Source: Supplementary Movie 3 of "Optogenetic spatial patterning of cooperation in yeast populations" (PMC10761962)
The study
The authors put the yeast invertase gene SUC2 under a blue-light-inducible promoter (OptoSuc2 strain). Invertase splits sucrose outside the cell into glucose and fructose, which can diffuse to neighbours. Lit cells are meant to act as cooperators (making invertase) and dark cells as cheaters. Light patterns set where each type sits.

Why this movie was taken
It tests the size of the lit domain. OptoSuc2 cells are embedded as an even lawn in a thin agarose layer over gel with 1% sucrose, in 6 cm dishes. A projector casts one line of blue light (460 nm) on each dish, and a flatbed scanner under the dishes images growth. The first image is subtracted as background; brighter gel means higher cell density. No fluorescent marker is shown. Fifteen dishes in five columns and three rows: line width appears to differ between columns (widest left, narrowest right), with rows probably the three replicates; this is inferred from the frames. The light itself is not shown. Printed clock (h:min) 10:00 to 85:00; scale bar 2 cm.

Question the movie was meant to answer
How does the width of the lit line affect where, when and how densely yeast grows in the lit and dark areas?

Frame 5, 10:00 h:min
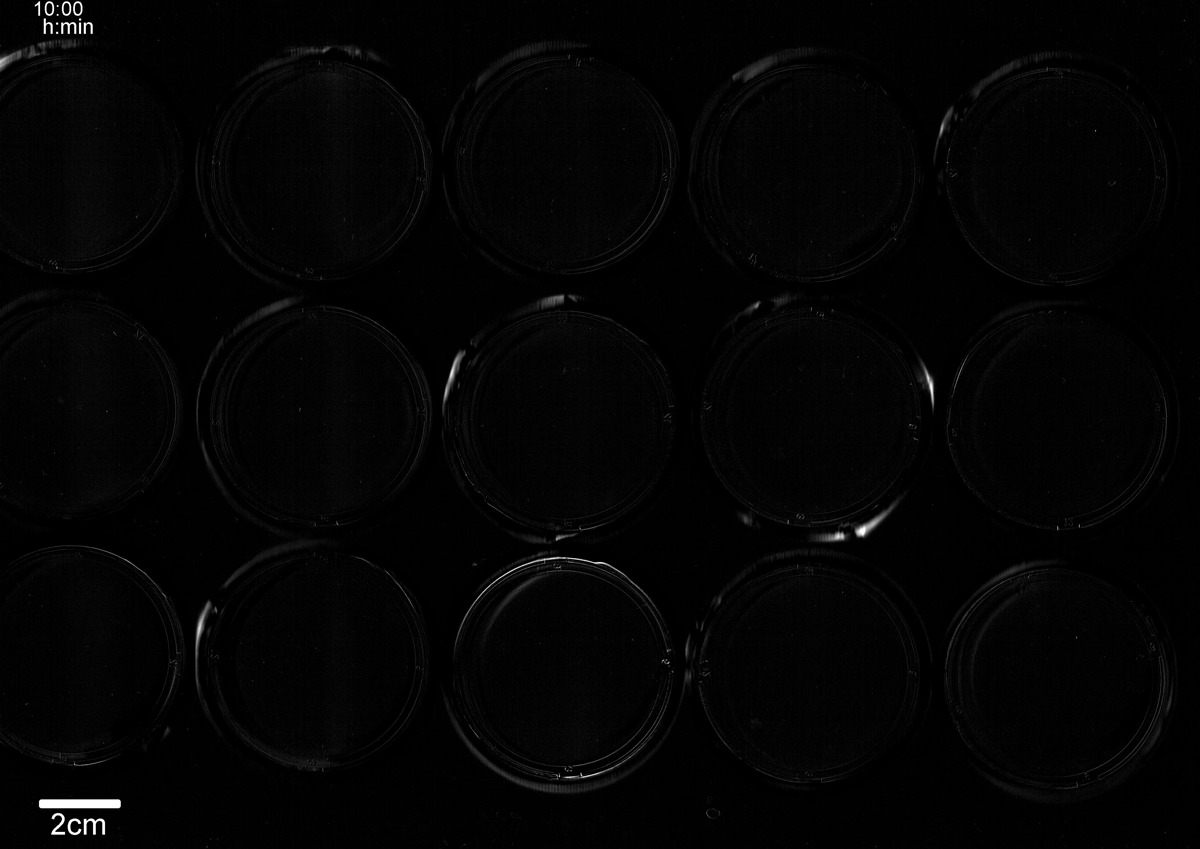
Each dish holds one genotype, OptoSuc2 yeast, fixed in agarose so that cells divide in place and local density records local growth. Blue light should switch on SUC2 transcription. Invertase then sits mostly in the periplasm and cell wall, where it splits sucrose. In liquid cultures nearly all the resulting hexose is known to escape before the producer can import it, and small sugars diffuse several millimetres through gel in hours. Lit cells therefore feed themselves and their dark neighbours, which import the sugar without making enzyme. Line width sets both the number of producers and the fraction of sugar lost to the flanks: a narrow line should leak most of its glucose, while the centre of a wide one is shielded by fellow producers.

At 10 h growth is just becoming detectable, and it appears first where producers are most numerous. Faint, soft-edged bands of denser cells cross the dishes in the two widest-line columns; the third column has only a hint, and the two narrowest show no convincing band. Cells there may be inducing SUC2 too, but their sugar is probably too diluted for measurable growth yet. The dark lawn shows no clear growth, so any leaked sugar has not visibly fed it.

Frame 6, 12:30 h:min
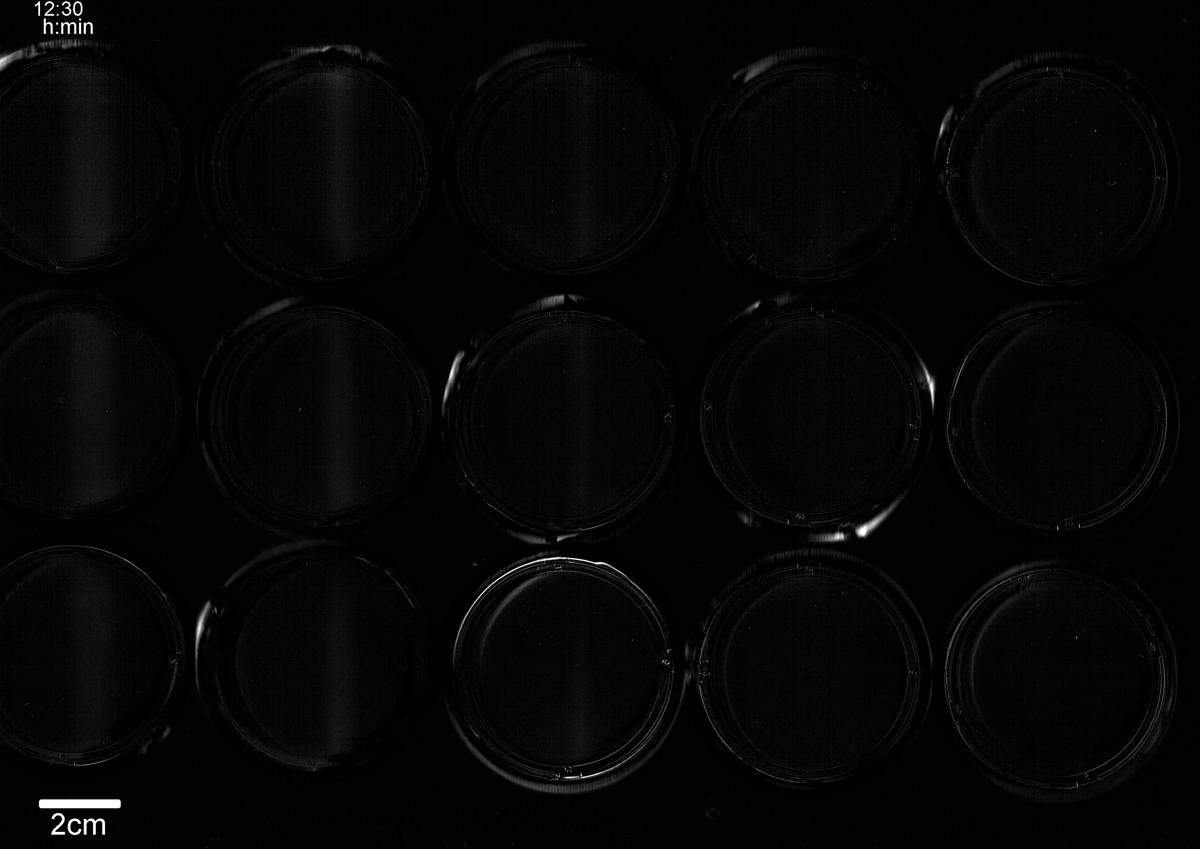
Lit producers are now dividing on sugar they release together, and growth is probably reinforcing itself: each daughter that makes invertase adds to the local glucose and fructose, raising supply for the whole band. Over 2.5 h the bands in the two widest-line columns have become clearly denser. That fits roughly one or two divisions, though scanner brightness is not a calibrated cell count.

The second-widest bands are almost as dense at their centres as the widest, so losses to the flanks do not yet cost them much. The third column now carries a thin, fainter band in all three replicates, confirming the earlier hint. In the fourth I see at most a trace, and in the fifth none. This graded delay fits narrow lines losing more of their sugar sideways, but a dimmer or scattered narrow beam inducing less SUC2 could contribute.

Dark cells show little growth beyond soft band shoulders, which could reflect shared sugar or stray light.

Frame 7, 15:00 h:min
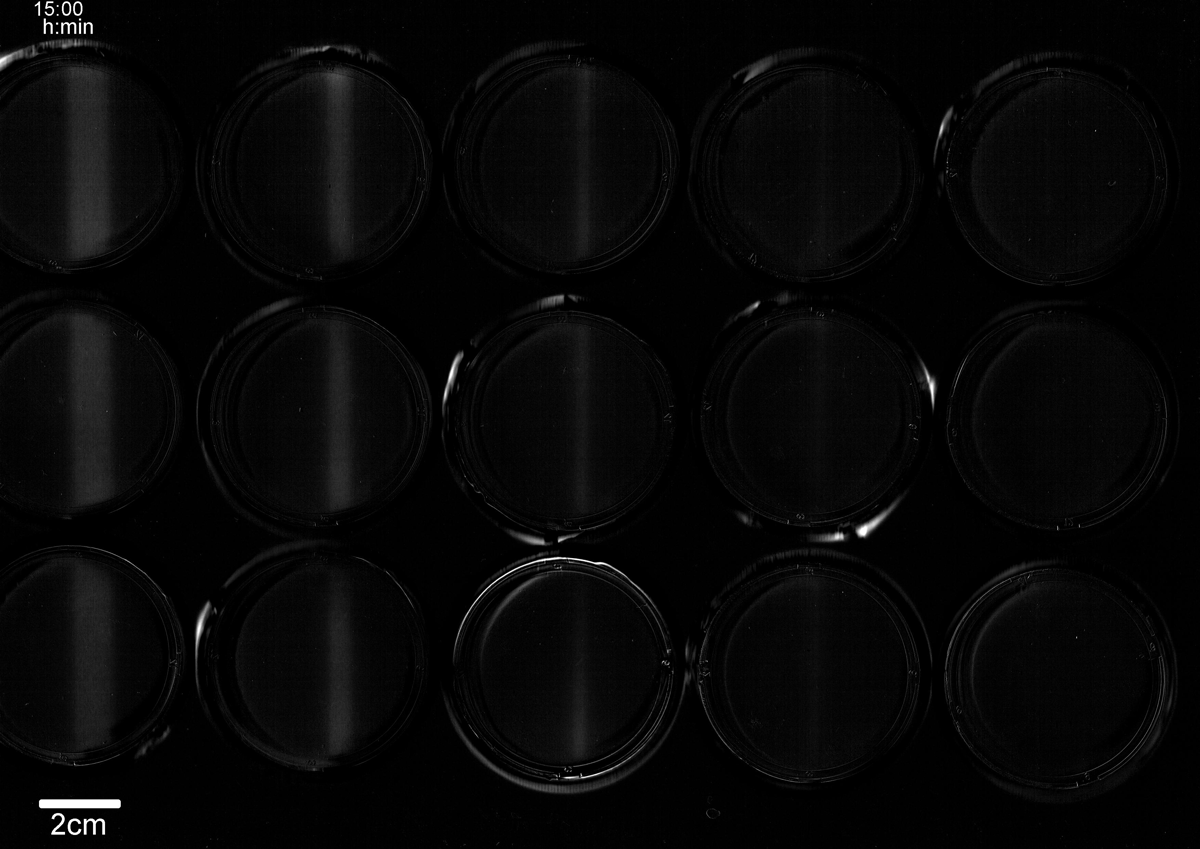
Lit producers keep dividing, and growth is still concentrated where SUC2 is induced. In the two widest-line columns the bands have roughly doubled in density signal since 12:30, so their edges stand out more from the dark lawn. In proportion to the band, though, the edges are no sharper: density still falls off over about 3 mm. That soft edge is what leaked hexose or stray light would give, and nothing here yet shows that producers hold on to their sugar better.

The widest bands are densest along their middle, and cells just inside the lit margins reach only about 65-87% of that density. This is as expected while retained sugar limits growth: central cells are surrounded by fellow producers, whereas marginal ones lose sugar to the flanks. A dimmer beam edge could contribute.

The third column's thin band is denser but still lags. In the fourth, a very faint line is now discernible in all three replicates, so narrow groups probably start late rather than fail outright. The fifth shows no convincing band. Dark cells beyond the margins show little growth, giving no clear sign of shared sugar feeding them yet.

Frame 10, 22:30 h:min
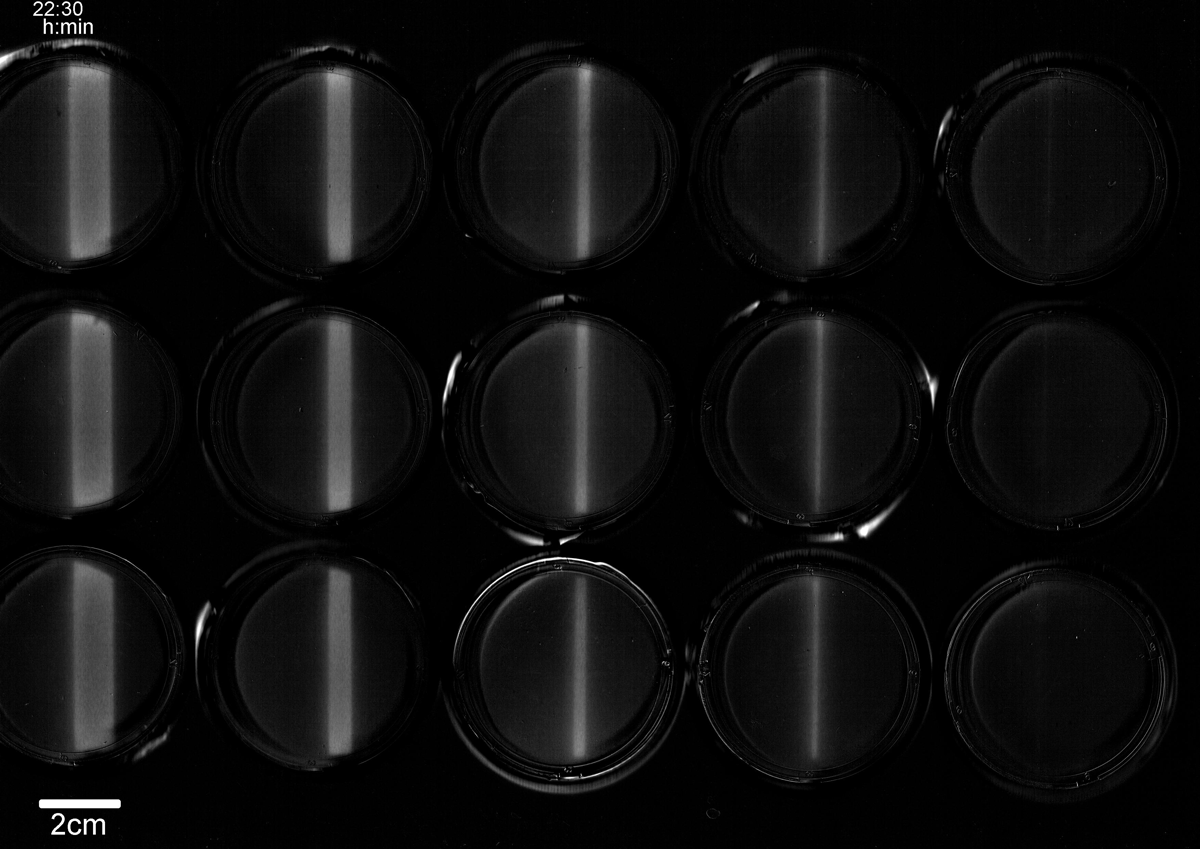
Producers have passed from a phase in which their margins lagged to one in which their margins lead. In the widest bands, cells just inside the lit edge were sparser than the middle at 15 h and are now about 10% denser, because the interior has nearly stopped gaining in the last 2.5 h while the margins continue. Interior cells have probably begun to compete for sucrose or another nutrient that marginal cells can still draw from the sparse flanks.

Narrower groups have built enough local sugar to grow well. The fourth column's line, barely detectable at 15 h, is now a distinct thin band in all three replicates. The third column's band has already caught the second's and overtaken the widest band's interior. This fits self-reinforcing growth: few producers lose most of their hexose at first, but each division adds invertase and importers. The fifth column has a faint line in the top dish and only traces in the others.

Dark cells within a few millimetres of established bands are thickening, which suggests leaked glucose and fructose are feeding non-producers, although stray light could contribute. A thin haze also covers lawn about a centimetre away, similar in most dishes whatever the line width. That part may be growth without the line, for instance on leaky SUC2 expression.

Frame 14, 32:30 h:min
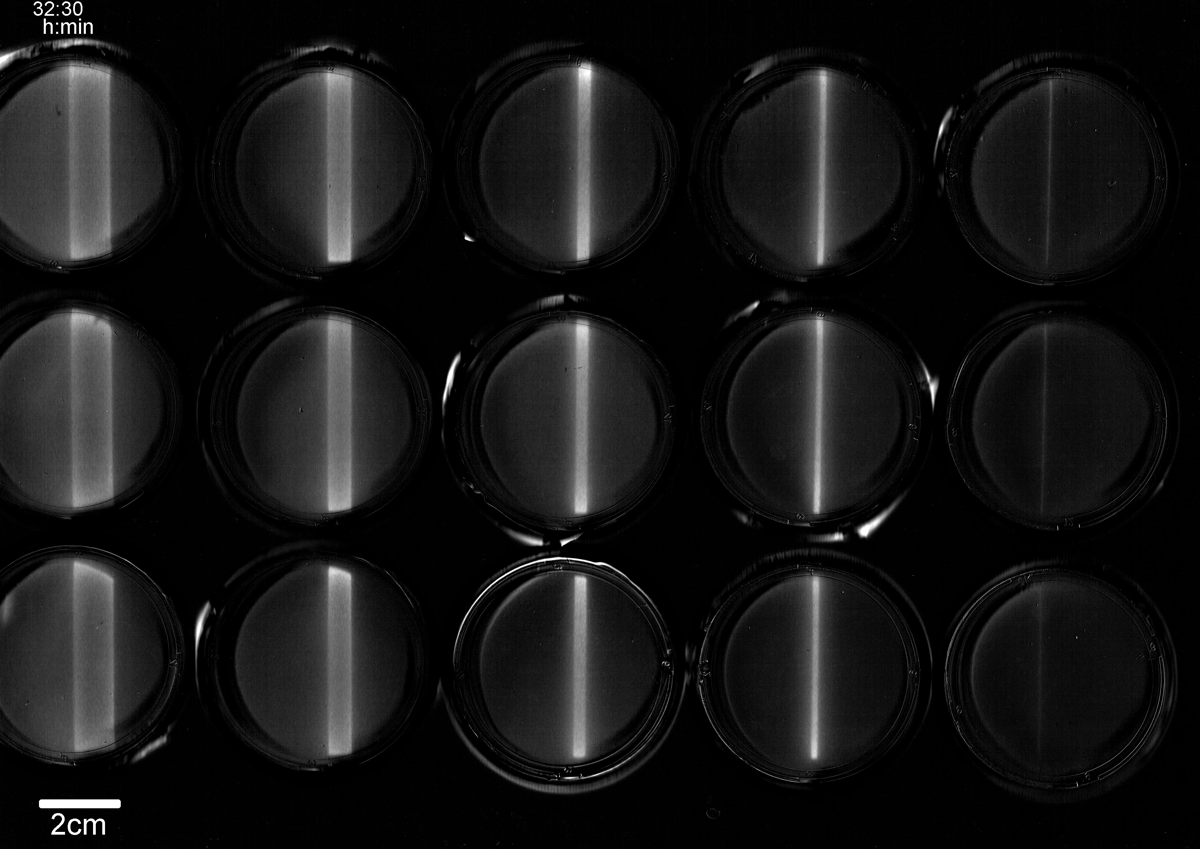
Sugar released by producers is now clearly feeding the cheaters. In the widest-line dishes, a zone of dark-cell growth has spread outward from the band: on the roomier flank, lawn 2 mm from the edge reached a given density at about 20-22 h, and lawn 14 mm away only at about 28-32 h, roughly 1-1.6 mm per hour. Growth in this order points to a signal or food arriving from the band, and hexose can diffuse about a centimetre in a day. The lawn is fainter beside the narrow lines and faintest in the fifth column. This grading argues against leaky dark SUC2 expression alone, which should be similar in every dish, though stray light would also scale with width.

Producers inside the widest bands have gained almost nothing since 22:30, while their rims have gained up to a third. Margin cells, probably drawing sucrose and other nutrients from the flanks, now benefit from the position that cost them early. The same access would explain why the third- and fourth-column bands kept growing: both are now half again as dense as the widest interior or more, and the fourth has become the densest.

The fifth column's line is now visible in all three replicates, strongest in the top one, so even these few producers start, only late.

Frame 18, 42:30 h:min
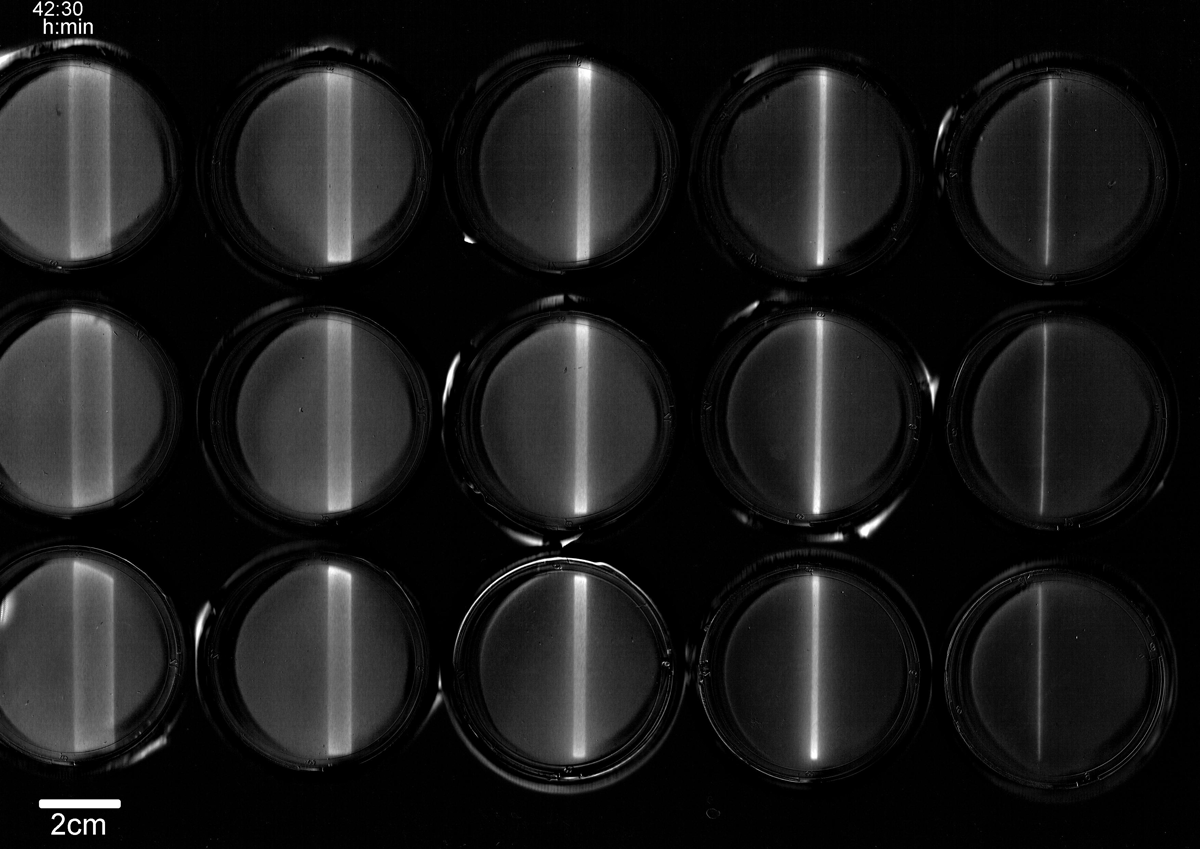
The fewest producers have now escaped their slow start: in the fifth column the line has gone from barely visible to a distinct, sharp stripe, more than doubling in density signal in all three replicates. The rank seen at 32:30 persists (top ahead, bottom last), as expected if small differences in early density or light dose are carried forward by self-reinforcing growth. The remote lawn in these dishes thickens only modestly, so these producers still share little sugar in total.

The fourth column's producers are the densest in the experiment. Few mouths draw on a wide, sparse flank that still supplies sucrose and other nutrients, so being narrow, costly early, probably pays per cell later.

The main growth beside the two widest lines is now among cheaters, whose lawns have filled in a centimetre or more from the band while the band interiors gained only a few percent. On the roomier side of the widest lines, the lawn is now denser far out than a few millimetres from the band. Illuminated spots in an earlier plate study gave a similar ring of poor cheater growth, attributed to producers draining shared nutrients nearby (PMC8386412). That is a plausible reading here, but which nutrient has run short cannot be told.

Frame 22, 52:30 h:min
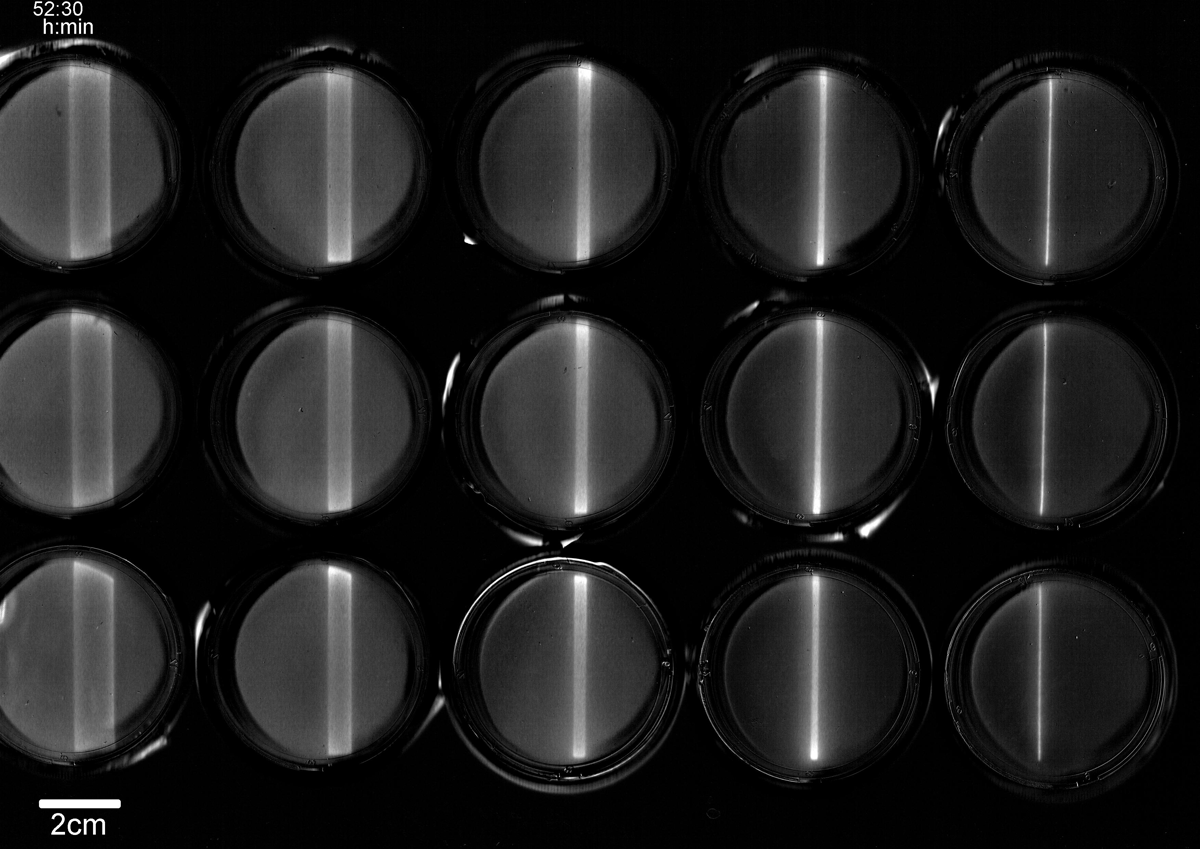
The system has split by line width: where producers are many, they have almost stopped, and where they are few, they surge. In the fifth column the stripes gain another half or more in density signal and now equal or exceed the third column's bands, with the bottom replicate still the faintest. Dark cells within about 2 mm of these stripes thicken just as strongly, forming a first clear halo, so even this small group now seems to feed near neighbours; stray light at the beam edge could help. The fourth column's producers gain only a few percent, probably nearing their local limit.

Cheater lawns are still filling at all but the widest lines. Lawn a centimetre from the third column's bands gains about 20-40%, and the second column's far flanks also thicken. In the fourth, the lawn stays densest beside the stripe and fades over several millimetres, as expected for hexose diffusing from a thin source and being eaten by cheaters on the way.

In the widest dishes, change is slight, mostly on the narrower flank. Their producers keep a lead: the interior is about a quarter denser than the nearby lawn and the rims more than half denser. Lines are densest at their ends, which fits the idea that access to unused medium limits producers, although thicker gel near the wall could look the same.

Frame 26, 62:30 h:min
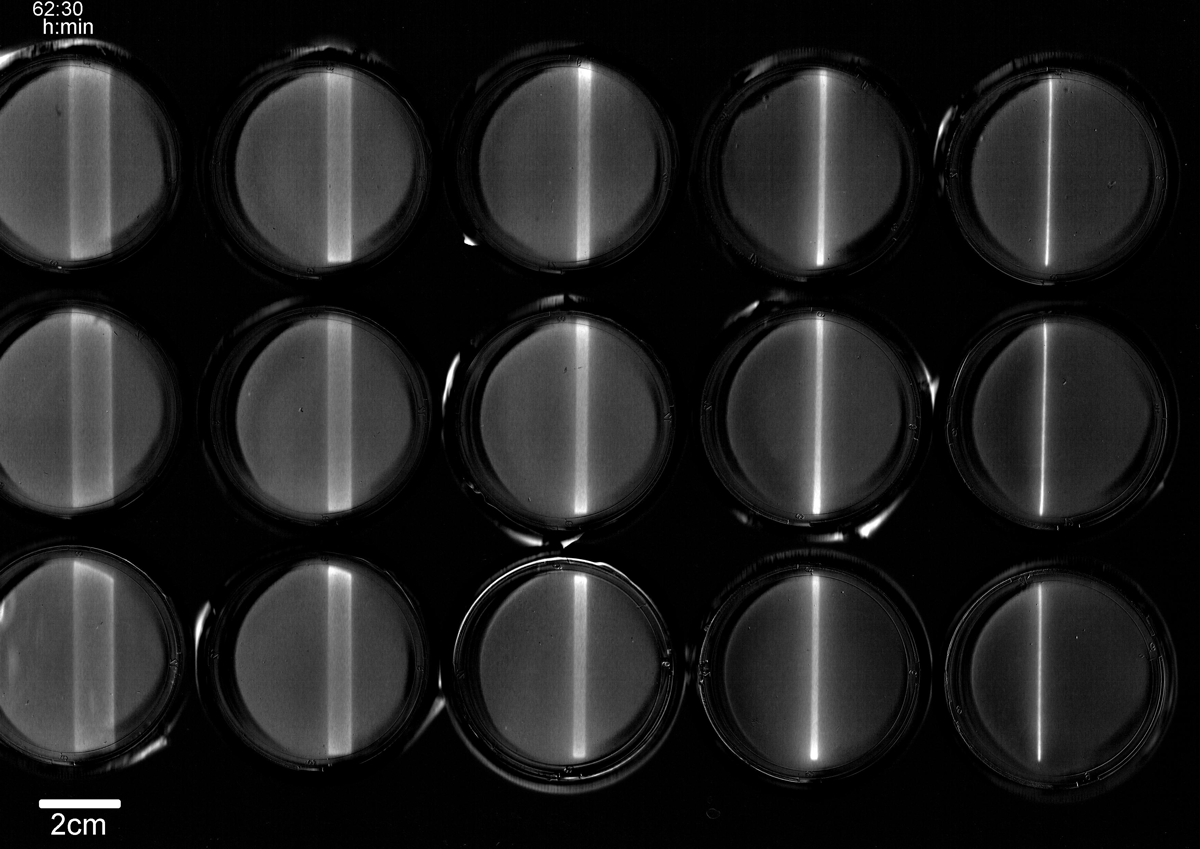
Growth is now strongest where producers are few. In the fifth column the stripes gain another 10-20% in density signal without visibly widening. The middle replicate has drawn level with the top one, and the bottom, the latest starter, is within a few percent. Convergence is expected if self-reinforcing growth sets when a stripe starts, while local nutrients or crowding set where it stops, although scanner compression could also shrink the gap. The constant width fits embedded daughters staying in place and SUC2 induction staying where the light falls.

Cheaters are now the slower, later beneficiaries. Lawn a centimetre from the fourth-column lines thickens by about a fifth to a third while the stripes barely change, and the third and fifth columns' lawns gain too. The bottom fourth-column dish has a clear halo beside its stripe, whereas the middle dish's lawn is flatter, so the sloping profile I described earlier is not equally strong in all replicates. Continued hexose leakage from a nearly full stripe would explain this gain, but weak dark SUC2 expression could add to it.

The lawns beside the widest lines have almost stopped. Inside those bands, however, lit cells gain a few percent after about 20 h of near-standstill. That suggests a little usable substrate remains or is still arriving there.

